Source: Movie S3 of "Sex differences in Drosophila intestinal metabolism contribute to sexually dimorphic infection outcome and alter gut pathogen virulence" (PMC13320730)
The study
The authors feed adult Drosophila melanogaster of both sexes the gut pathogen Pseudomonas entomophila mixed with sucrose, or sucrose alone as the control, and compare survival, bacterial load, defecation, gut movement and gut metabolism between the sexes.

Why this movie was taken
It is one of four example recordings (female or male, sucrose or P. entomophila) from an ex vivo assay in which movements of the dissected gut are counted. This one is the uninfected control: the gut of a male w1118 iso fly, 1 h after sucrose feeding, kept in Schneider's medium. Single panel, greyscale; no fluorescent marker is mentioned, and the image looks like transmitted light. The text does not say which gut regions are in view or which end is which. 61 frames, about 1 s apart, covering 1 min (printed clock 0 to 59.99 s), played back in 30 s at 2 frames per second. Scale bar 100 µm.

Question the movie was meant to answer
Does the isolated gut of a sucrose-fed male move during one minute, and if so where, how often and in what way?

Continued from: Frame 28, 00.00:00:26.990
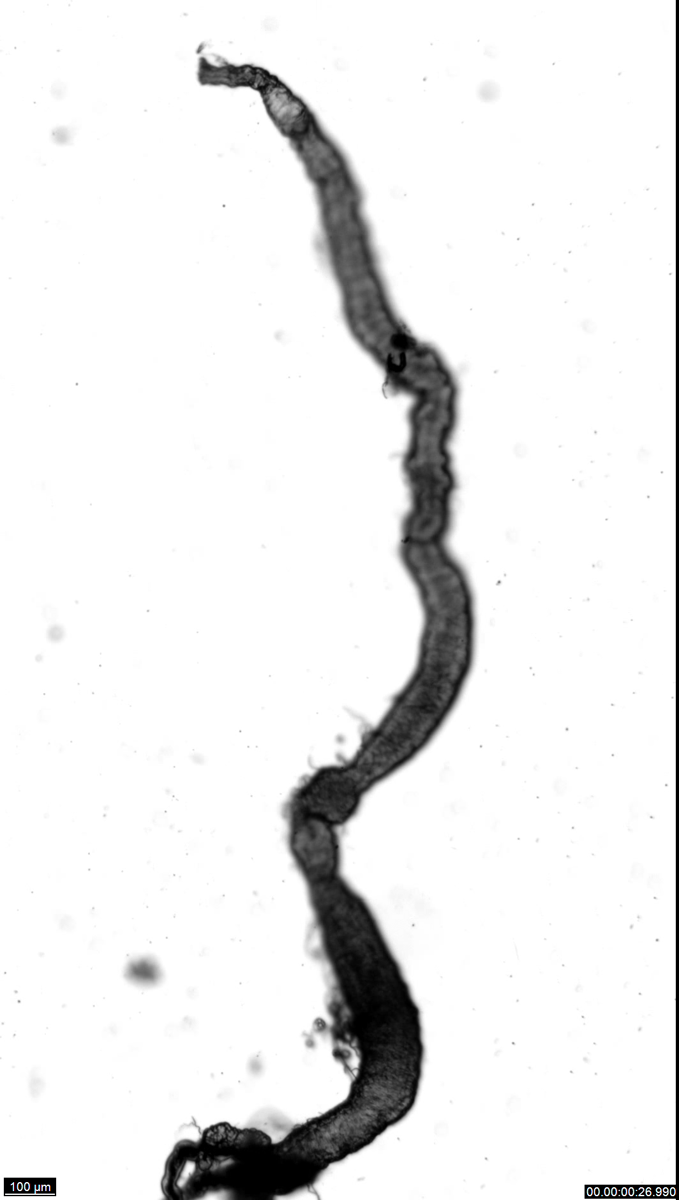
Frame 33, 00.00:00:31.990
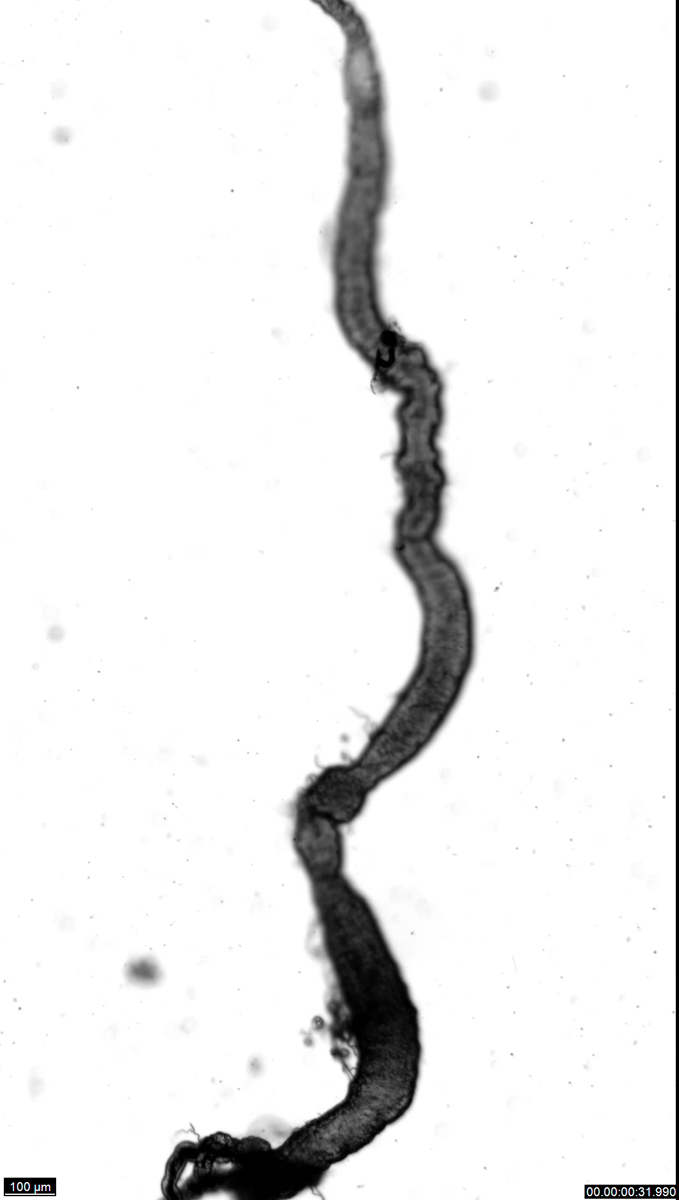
The narrow limb holds its one-sided contraction for about three seconds, then releases it and swings rapidly the other way. Until 30 s the bulb creeps slightly farther and stays short and crumpled, which fits sustained tension in longitudinal fibres. By 31 s it has only returned to about where it was at 27 s. In the next second it travels roughly 165 µm, the largest swing so far. Bulb-to-clump length grows by about 9% between 30 and 32 s, so longitudinal fibres relax as well as the limb changing sides.

The limb now curves in an S, with its lower part concave toward the direction of travel. Release and recoil alone would probably leave it straighter, so opposing fibres may be pulling. The bulb and adjoining collar look slimmer and longer, suggesting that relaxation is greatest near the tip, though blur there makes tilt possible.

The opaque segment pinches again at 28 s, three seconds after its last pinch and at the same place, but only by about 7 µm, and it relaxes over one to two seconds. The clump and scalloped segment shift about 20 µm opposite to the swing, as expected of a pivot. The swelling shifts about 10 µm the same way as the limb, its shape unchanged, but does so at 30–31 s, before the fast swing, so the swing is not what moves it. No constriction travels along the gut.

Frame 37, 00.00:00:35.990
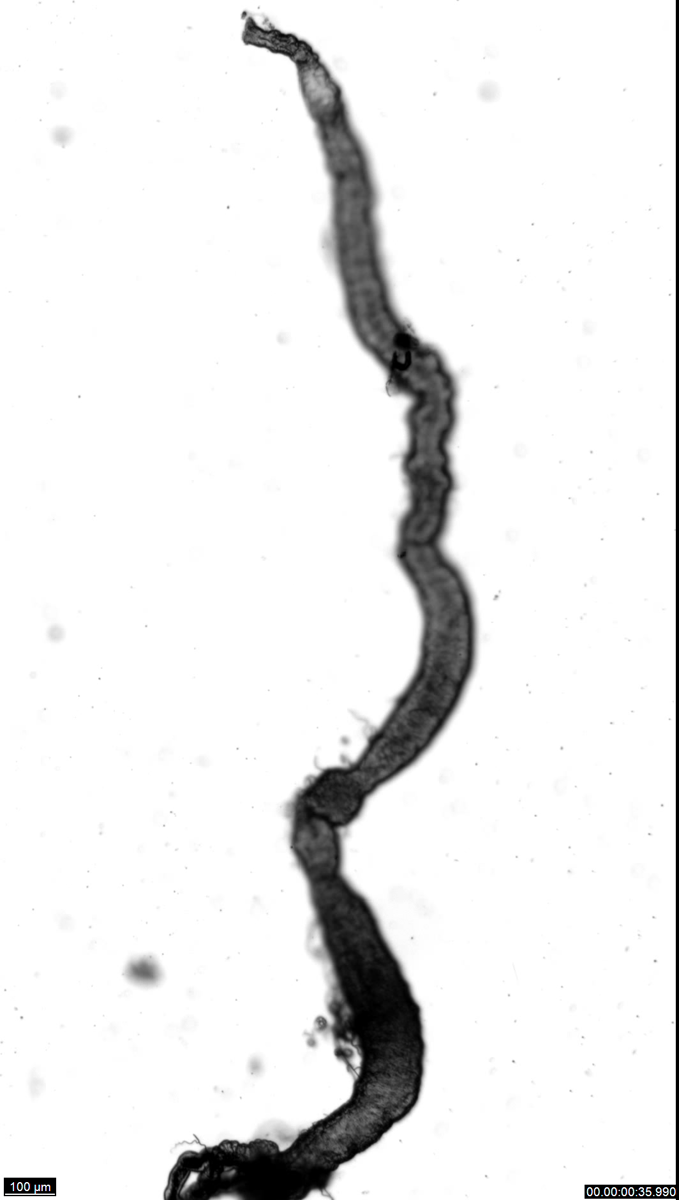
The narrow limb stretches its swing a little further, holds it for about a second, then reverses again, so its longitudinal muscle is still alternating sides half a minute into the recording. The bulb travels another 25 µm by 33 s and stays near there until 34 s. It then returns about 40 µm in the next second and about 70 µm in the one after. The S-curve opens into a nearly straight slant, and bulb-to-clump length barely changes. This build-up after a pause suggests one side relaxing while fibres on the other begin to pull; passive recoil would probably be fastest at first. The cut end returns to view, bent and wrinkled, perhaps from local shortening.

The clump swings about 35 µm the opposite way, mostly after 34 s, and the displacement fades along the intact scallops, as towing predicts. The opaque segment shifts under 10 µm while the waist hardly moves. Its tapered part stays smooth until 36 s, then narrows by about 4 µm at the usual place; the long gap since the pinch at 28 s may hide one that fell between frames. The far-end lobe sinks by about 15 µm and looks flatter, so its activity has changed from rapid pulsing to a slower movement. No constriction travels along the gut.

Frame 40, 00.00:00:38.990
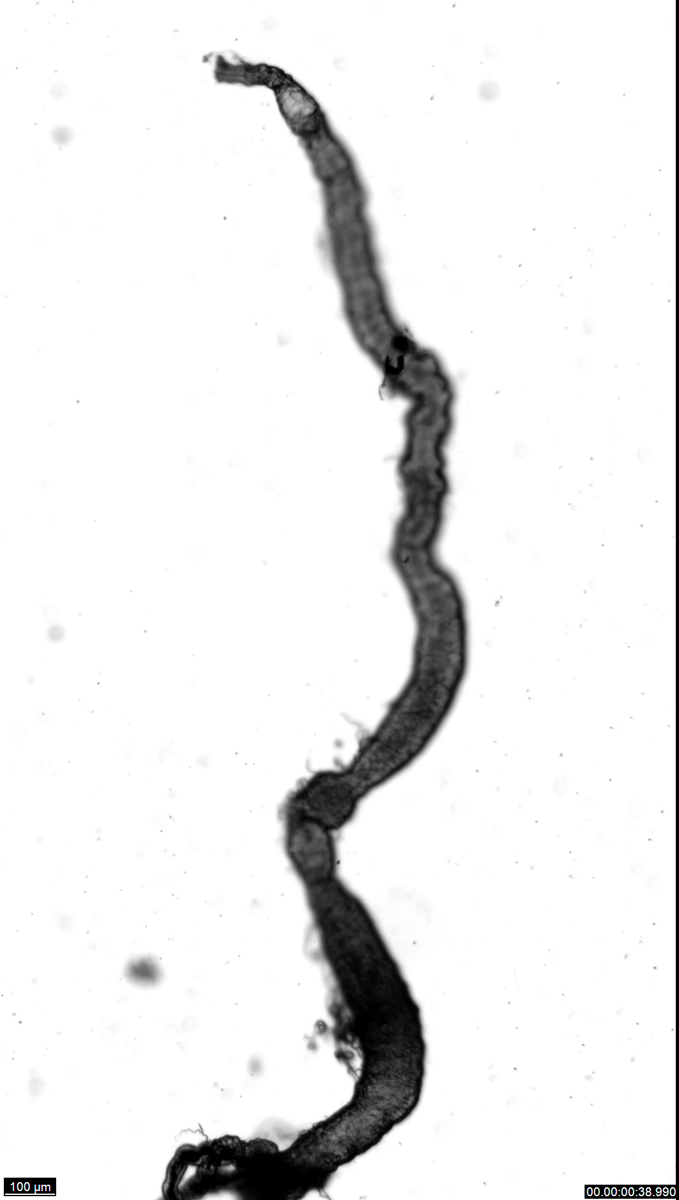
The narrow limb completes its swing and gathers in its tip, then almost stops. The bulb travels about 45 µm in the first second, about 25 µm in the next, and hardly moves in the third. Bulb-to-clump length falls roughly 4%, the bulb becomes shorter and rounder, and the cut end turns farther across the axis. Longitudinal fibres near the tip are therefore probably shortening as well as bending the wall, then holding tension, though tilt may contribute.

While the limb pauses, the middle tube and waist shift about 10–15 µm sideways, chiefly in the last second. The clump moves less, and the opaque segment stays nearly still. Displacement greatest away from the limb and out of step with it argues against simple towing, so muscle around the waist may be weakly active. The short segment beyond the swelling looks slightly rounder with a clearer neck, perhaps a local contraction, but a small twist could do the same. The scallops persist, and no constriction travels along the gut.

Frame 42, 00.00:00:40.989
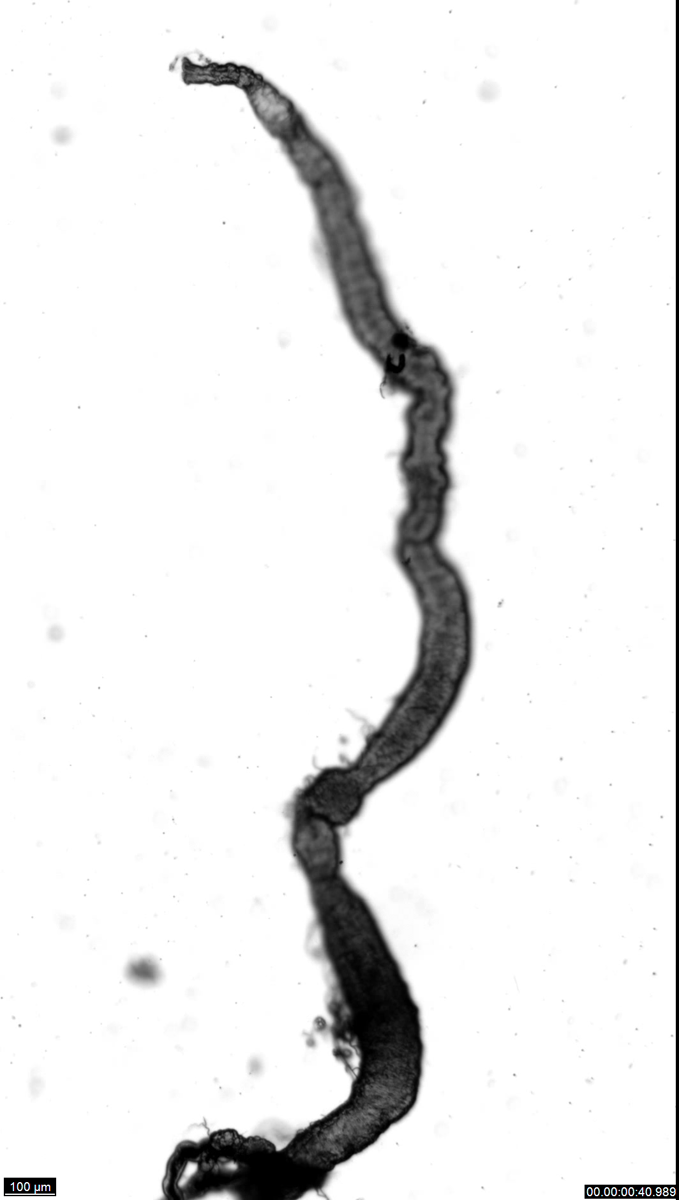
The narrow limb relaxes lengthwise as it bends further to the same side, so the pause near 39 s was a plateau within that swing, not its end. The bulb travels about 40 µm in the first second but only about 10 µm in the next, while bulb-to-clump length recovers by roughly 2%. The bulb itself becomes longer and slimmer. Longitudinal fibres around the bulb are therefore probably letting go while those on the inside of the curve keep pulling; a smaller tilt could contribute.

The swelling, the short segment beyond it and the waist slip back by about 10–13 µm over the two seconds, to where they were before their jump at 39 s. That jump was therefore a brief, reversible pull. The clump hardly moves and the limb is travelling the other way, so the limb is an unlikely cause. The tissue at the far end of the opaque segment retreats by about 6 µm at the same time, so the pull may have come from there or from the opaque segment itself, rather than from muscle at the waist. The short segment keeps its shape, so its apparent neck at 39 s is not developing into a clear contraction. The opaque wall is smooth, and no constriction travels along the gut.

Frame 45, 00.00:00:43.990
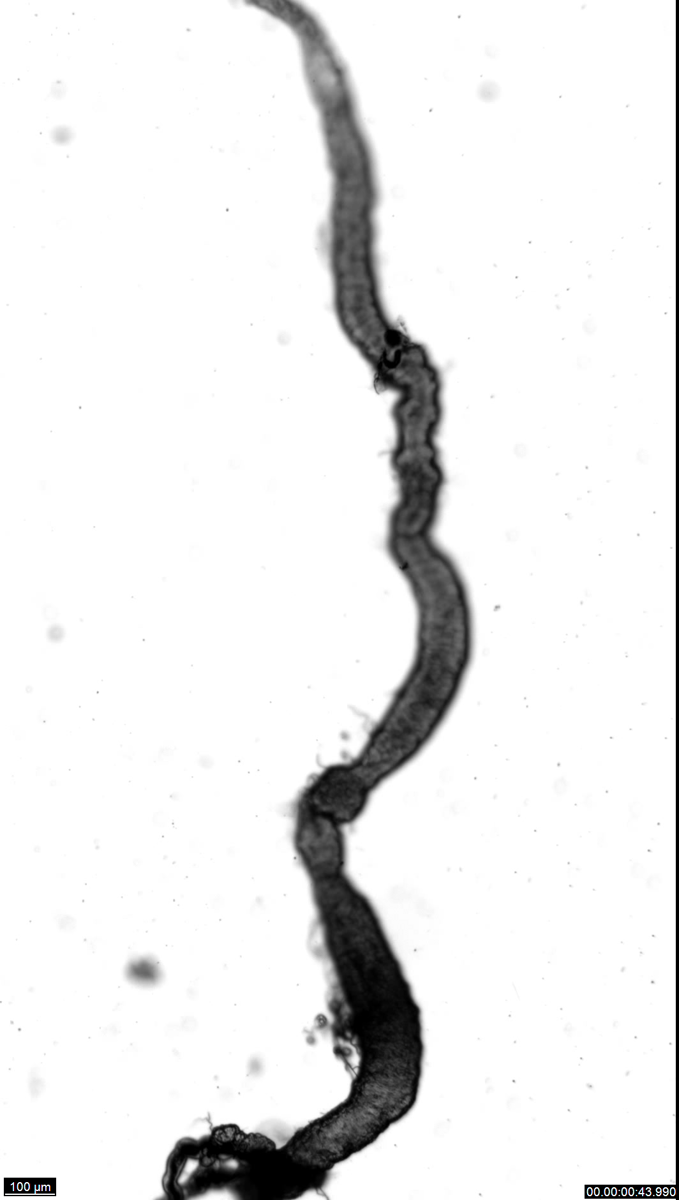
The narrow limb reverses again: it eases back at first, pauses, then rapidly releases its one-sided bend. The bulb returns by about 30 µm by 42 s, while the cut end unbends somewhat more, and both nearly stop for a second. By 44 s the bulb has travelled another 100 µm or so. Bulb-to-clump length recovers by about 6% and the bulb becomes long and slim, so longitudinal fibres near the tip are probably relaxing. The lower limb becomes concave toward the direction of travel, as at 32 s, which suggests that opposing fibres also pull. The limb's blurred upper part leaves tilt as a possible contributor, and the cut end goes out of view.

The tapered part of the opaque segment narrows weakly at 42 s, by about 5 µm, six seconds after the previous pinch and at the same place, then relaxes over the next one to two seconds. It closes before the limb's fast release, as at 19 s, but other pinches had no release behind them, so a link is only a guess.

The clump and scalloped segment shift about 20 µm the opposite way in that last second, as expected of a pivot. The swelling drifts under 10 µm, and no constriction travels along the gut.

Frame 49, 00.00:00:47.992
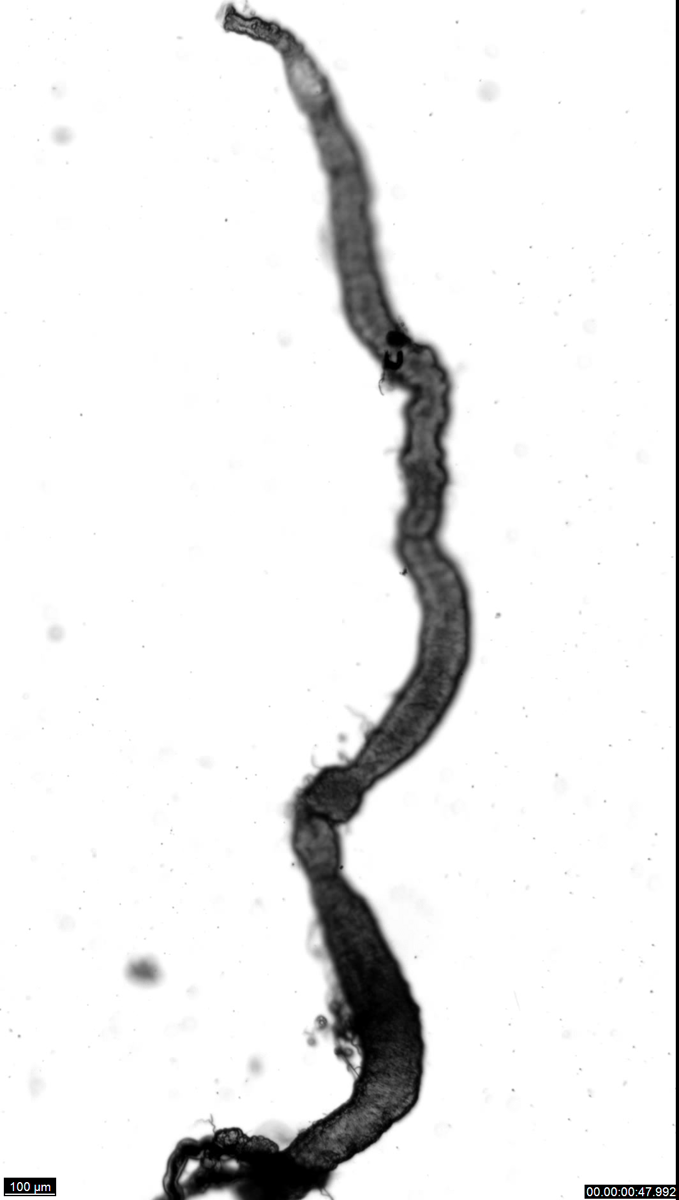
The narrow limb holds its released position for about two seconds, then turns back in a smaller, gentler bend. The bulb stays almost still until 46 s, returns about 20 µm in the next second and only about 10 µm in the one after. Bulb-to-clump length is nearly unchanged, so the limb bends without net shortening. The hold suggests maintained tension in longitudinal fibres on one side; the slowing return fits those fibres relaxing and the wall recoiling, although a weak opposing pull is equally possible. The bulb looks somewhat shorter, and the cut end comes back into view bent and wrinkled, perhaps shortened locally or simply in better focus.

The clump and scalloped segment first shift 15–20 µm further in the direction they took during the last swing, although the bulb has stopped, then reverse by about 30 µm as the limb turns back. That lag could be the tail of the pivot or weak activity of their own. The swelling drifts under 10 µm. The opaque segment narrows very faintly at 48 s, by about 3 µm, again six seconds after its last pinch; alone I would ignore it, but the place and timing match. No constriction travels along the gut.

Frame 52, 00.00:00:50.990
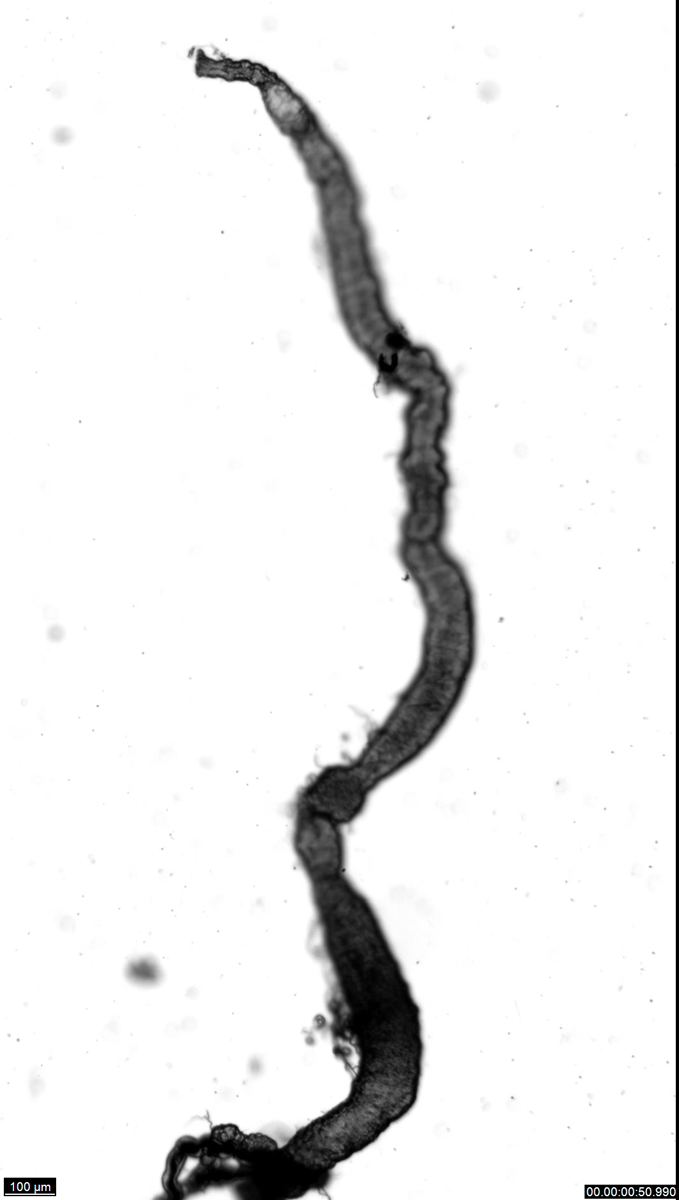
The narrow limb picks up its gentle return swing again and now shortens along its length. The bulb had slowed to about 10 µm in a second, but it travels roughly 30 µm in the next, then about 20 and 15 µm, both sideways and toward the clump. Bulb-to-clump distance falls about 4–5%, partly because the limb curves more, while the bulb becomes shorter and rounder and the cut end turns farther across the axis. This renewed pull fits longitudinal fibres contracting on the inside of the curve better than the relaxation and recoil I favoured in the last note. The steady slowing suggests tension nearing a plateau, though tilt may exaggerate the shortening.

The wall around the clump rotates slightly with the limb, and the lower scalloped segment and middle tube shift by only about 10 µm, contours intact. The waist and opaque segment hardly move, the opaque wall is smooth by 50 s, and no constriction travels along the gut, so activity in these seconds is mainly bending and shortening of the limb.

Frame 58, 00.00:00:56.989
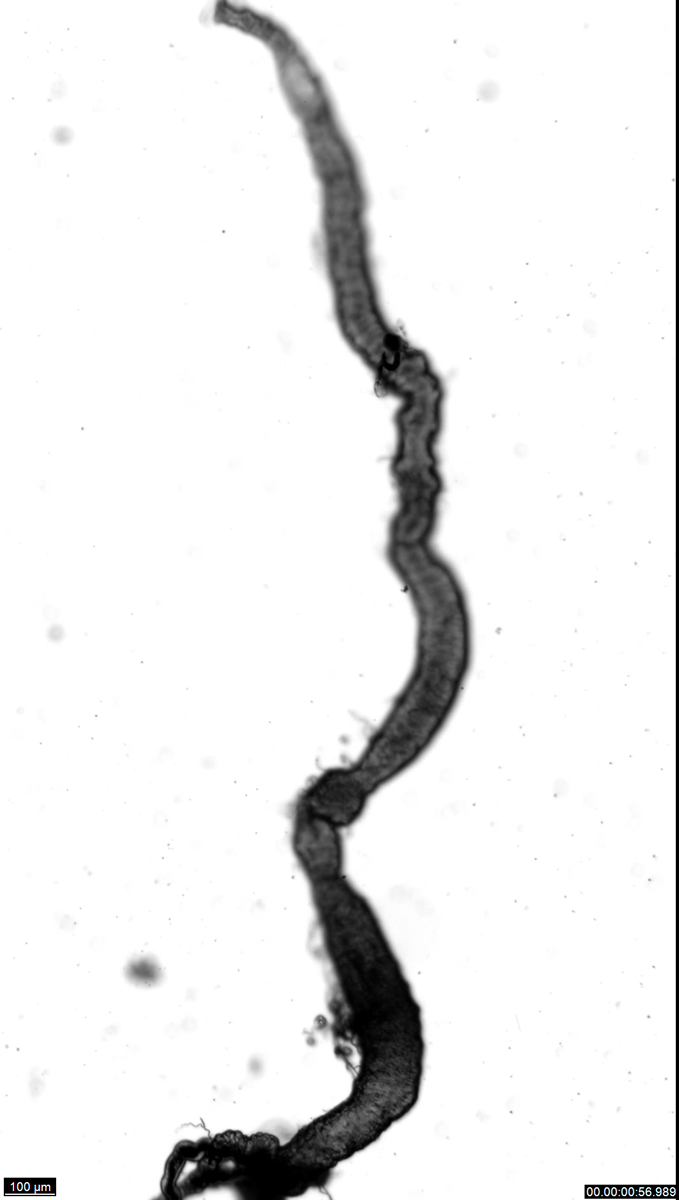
The narrow limb completes another slow contraction and then lets go quickly. In the first second the bulb is drawn about 20 µm toward the clump, then creeps only another 20 µm or so over four seconds, staying short and crumpled while the bulb-to-clump distance falls 2–3%. In the last second the bulb travels about 90 µm outward and sideways, that distance grows by roughly 10%, and the bulb turns slim and pale. Longitudinal fibres probably held tension and then relaxed together; blur near the tip means tilt may exaggerate the lengthening.

Similar fast releases came near 4–5, 20, 32 and 44 s. Spacing of 12–16 s suggests a loose intrinsic rhythm, although five events cannot establish one.

The opaque segment pinches clearly once more at 53 s, by about 8 µm at its usual place, and relaxes over two to three seconds. Since 5 s its pinches have come 3–8 s apart, most often about 6 s, so this ring of wall repeats about twice as often as the limb releases. Closing within a second and opening more slowly is what a brief muscle twitch would give.

The scalloped segment stays nearly still during the hold, then shifts about 15–20 µm opposite to the limb's sideways swing, its scallops intact, as a pivot predicts. The waist barely moves, and no constriction travels along the gut.

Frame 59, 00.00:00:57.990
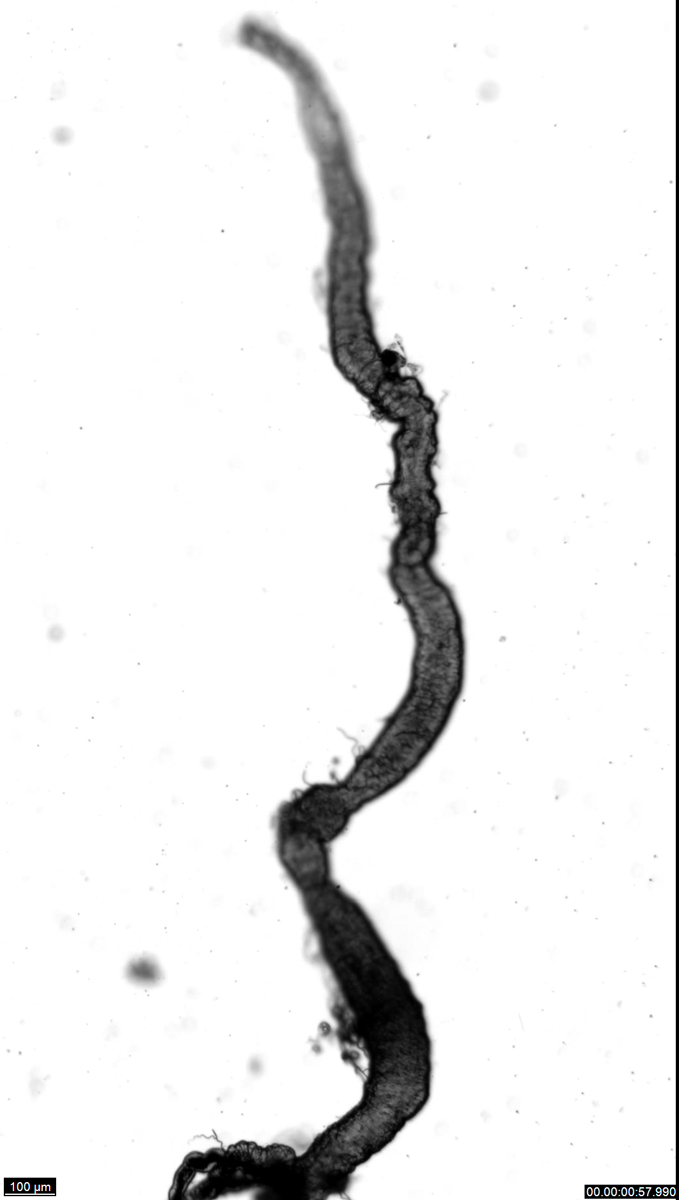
The whole gut now moves together for the first time, so strong activity is no longer confined to separate sites. Within a second the scalloped segment slides about 45 µm along the gut's axis, and the swelling moves a similar distance toward the opaque segment. The middle tube keeps its length. The joint between the swelling and the short segment folds more tightly and brings them about 10% closer, while the short segment itself keeps its length. The waist swings about 30 µm, the broad part of the opaque segment bows outward by nearly 20 µm, and the tissue at its far end moves inward by about 25–35 µm. Both ends of the opaque segment are thus displaced at once. The pull may come from longitudinal fibres in or beyond that segment, partly out of view, rather than from muscle around the waist, which the tube above simply follows.

The gut also rolls: the clump turns from the face of the tube to its edge. Sharper wall detail along much of the tube suggests a shift in depth, which could exaggerate the folding, but stationary specks exclude stage movement. The bulb is carried about 80 µm in the direction of the clump yet stays slim, unlike in earlier contractions, so towing and tilt probably contribute. No travelling constriction is visible.

